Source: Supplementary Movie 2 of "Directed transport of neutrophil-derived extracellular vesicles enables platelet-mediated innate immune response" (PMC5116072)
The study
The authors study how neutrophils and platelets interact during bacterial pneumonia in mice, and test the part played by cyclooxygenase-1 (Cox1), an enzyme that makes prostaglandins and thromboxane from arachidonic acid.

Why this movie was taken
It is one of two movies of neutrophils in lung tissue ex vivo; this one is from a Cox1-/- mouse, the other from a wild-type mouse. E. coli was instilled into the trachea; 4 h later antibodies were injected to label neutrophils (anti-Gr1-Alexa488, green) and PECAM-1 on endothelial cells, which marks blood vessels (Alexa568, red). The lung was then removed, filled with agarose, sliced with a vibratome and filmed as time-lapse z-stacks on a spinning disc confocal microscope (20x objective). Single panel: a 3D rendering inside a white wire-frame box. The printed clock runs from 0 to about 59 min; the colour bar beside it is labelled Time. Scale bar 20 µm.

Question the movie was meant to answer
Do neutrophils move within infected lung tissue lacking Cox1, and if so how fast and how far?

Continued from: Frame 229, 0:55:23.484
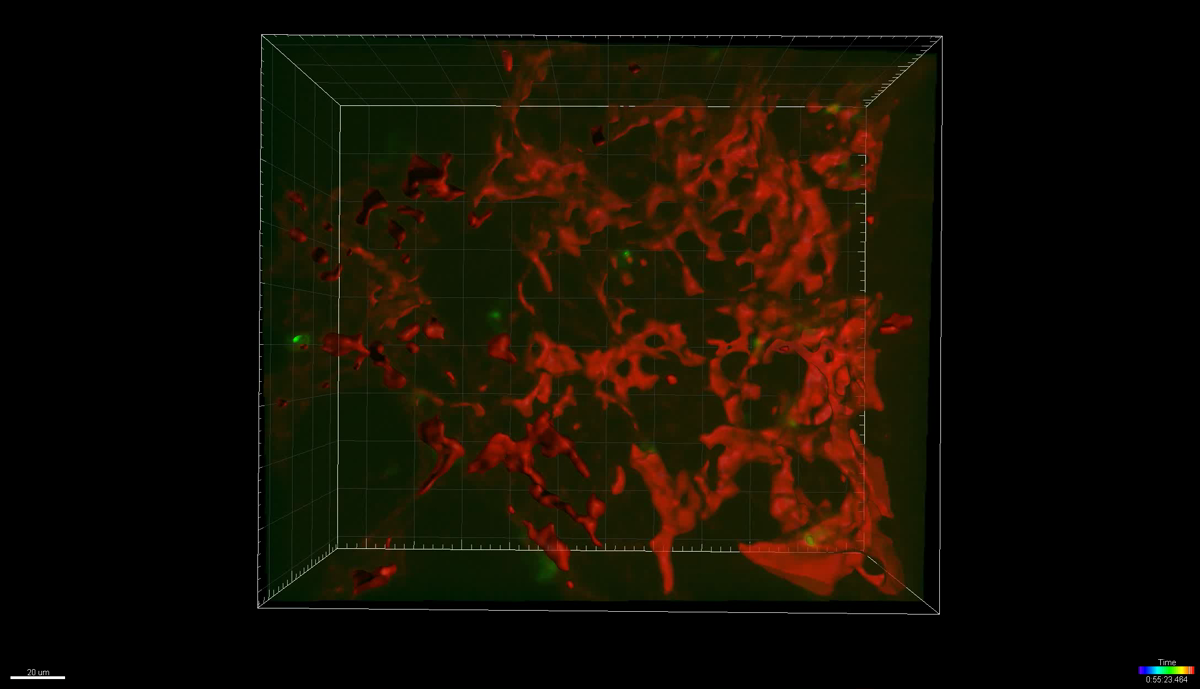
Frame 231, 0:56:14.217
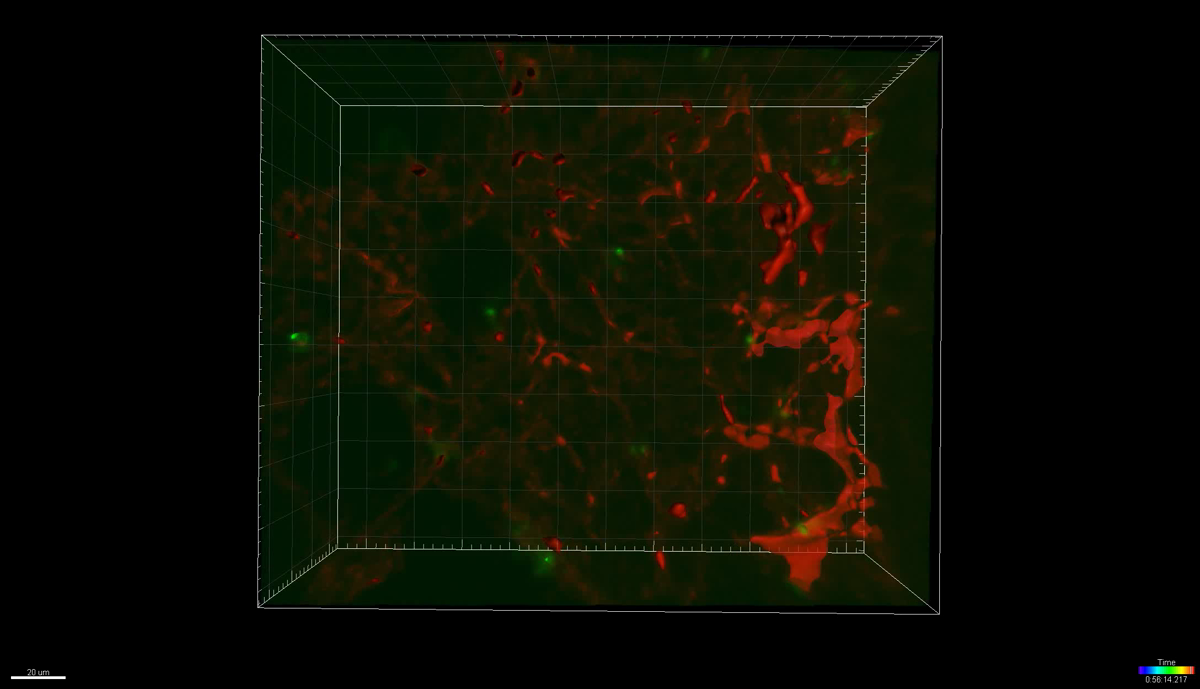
The Cox1-deficient neutrophils still show no independent crawling. Between two successive volumes, about a minute apart, the upper-bed cell, the marginal cell and the one at the edge of the dense bed step together by about 1-3 µm in much the same direction. Taken alone, a step that size could pass for slow crawling. Because separate cells share it and the vessel segments shift by about 2-3 µm the same way, a small shift of the slice or focus, or a processing offset between time points, is more likely. The lower-corner cell is displaced more, about 5 µm, possibly because of its depth.

Most of the PECAM-1-positive honeycomb drops out in the same step, leaving faint traces along several former capillary courses, so detection changed rather than endothelium. The dim lower-bed neutrophil remains after its neighbouring vessel segment vanishes, and faint Gr1 signal emerges where opaque endothelium had lain: unmasking, not recruitment. The lower-edge spot sharpens again almost in place.

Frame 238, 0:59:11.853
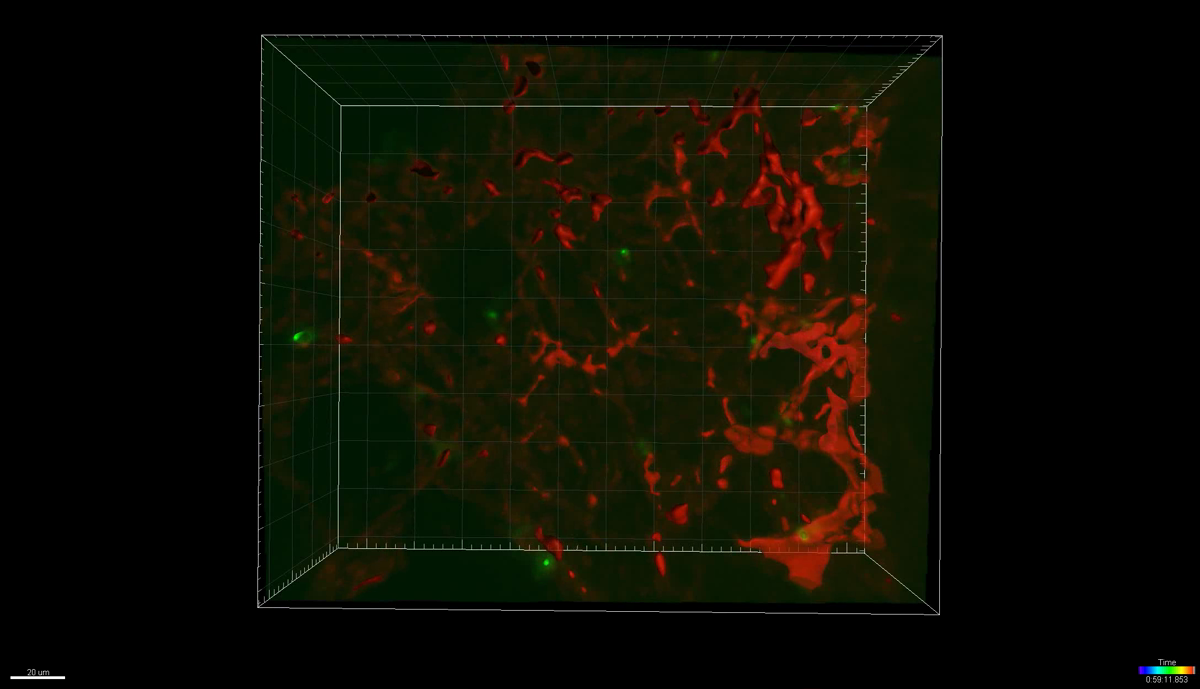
By the end of the hour, the Cox1-deficient neutrophils that can be followed are still anchored. The upper-bed cell and the one at the edge of the dense bed make one shared step of about 2 µm and then hold, while the marginal cell moves about 1 µm. The step largely undoes the previous one and the vessels share it, so it fits a slice or registration shift better than crawling. The lower-edge spot turns compact, diffuse and compact again in place.

PECAM-1 segments partly rejoin along their old courses in the last volume, within about a minute, a third return that fits intact capillaries with fluctuating detection. The dim lower-bed neutrophil once more lies at the end of its vessel segment, strengthening a stable position near endothelium.

Overall, motility is limited and early: one probable fast run and a few cells creeping about 5-10 µm against the capillaries in roughly the first half hour, then adherent, confined or unstimulated cells. Cox1 is therefore probably not essential for crawling. Whether Cox1 loss changes how many neutrophils crawl, or how far, needs the wild-type movie.

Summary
Mouse lung capillaries are narrower than neutrophils, which deform to pass (PMC12126238) and can be retained during infection before entering airspaces. Here, four hours after E. coli, PECAM-1 shows a honeycomb of capillaries around probable alveolar spaces, with Gr1-labelled cells, presumably mostly neutrophils, scattered among them. Rotation at clock 0 shows that many apparent contacts were only alignments in depth, so cells inside vessels could not be separated from cells outside.

Between about 2 and 5 min, one isolated cell appears to crawl away from the bed and is then lost. More slowly, the upper-bed cell moves about 10 µm past nearby capillaries in the first 15 min, the dim lower-bed cell about 10 µm to the end of a vessel segment between about 10 and 20 min, and the upper-corner cell about 5 µm between 14 and 27 min. Later, the cells that can be followed stay nearly in place, mostly making small steps shared with vessels. The Gr1 cluster at the lower edge changes from several lobes to a compact spot (14–40 min).

PECAM-1 fades smoothly for about 35 min, probably by bleaching, then returns briefly along the same courses near 49 and 55 min and partly near 59 min. Empty space brightens with the two stronger returns, so these are changes in detection and the capillaries persist.

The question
Partly answered: some neutrophils lacking Cox1 do move. The isolated cell covers about 40 µm in 4 min, near 10 µm/min, if it is one cell throughout. Slower cells cover about 5–10 µm relative to vessels at roughly 0.4–1 µm/min. After about 27 min, displacement is typically 1–3 µm per interval, occasionally about 5 µm, and largely shared with the tissue. The clock-0 rotations contain no motility information, and volumes are about a minute apart, so faster excursions could be missed. Drift, view tilt, lost signal and few traceable cells prevent a reliable mean speed or distance. The companion wild-type movie starts with more Gr1-labelled spots and also appears to mix lingering and shifting cells; with one movie each and no drift-corrected comparison, no effect of Cox1 loss can be claimed.

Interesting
First, movement comes early and then dies down: one probable runner and a few slow crawlers precede general arrest. Cells may have reached adhesive sites, or gradients, slice health or illumination may limit them. Confidence is moderate for slow crawling and low to moderate for the run. Drift-corrected 3D tracking in several mice, with integrin blockade, added chemoattractant and reduced light, would test this.

Second, the lower-edge Gr1 body splits, merges and shrinks without clearly travelling. It could be a small neutrophil cluster rearranging, one cell changing shape, or dying cells. Confidence in a biological change is low, because noise and depth shifts could mimic it. Higher-resolution imaging with nuclear, membrane and viability dyes, plus Ly6G to exclude Gr1-positive monocytes, would help.

Third, the dim lower-bed cell crawls to the end of a thick vessel segment, stops, and is still there whenever PECAM-1 returns, perhaps retained at a narrowing or branch. Confidence is moderate for the move and stable proximity, but low for contact or trapping. Filling vessels with labelled dextran and imaging basement membrane would show whether it is inside, crossing or outside.

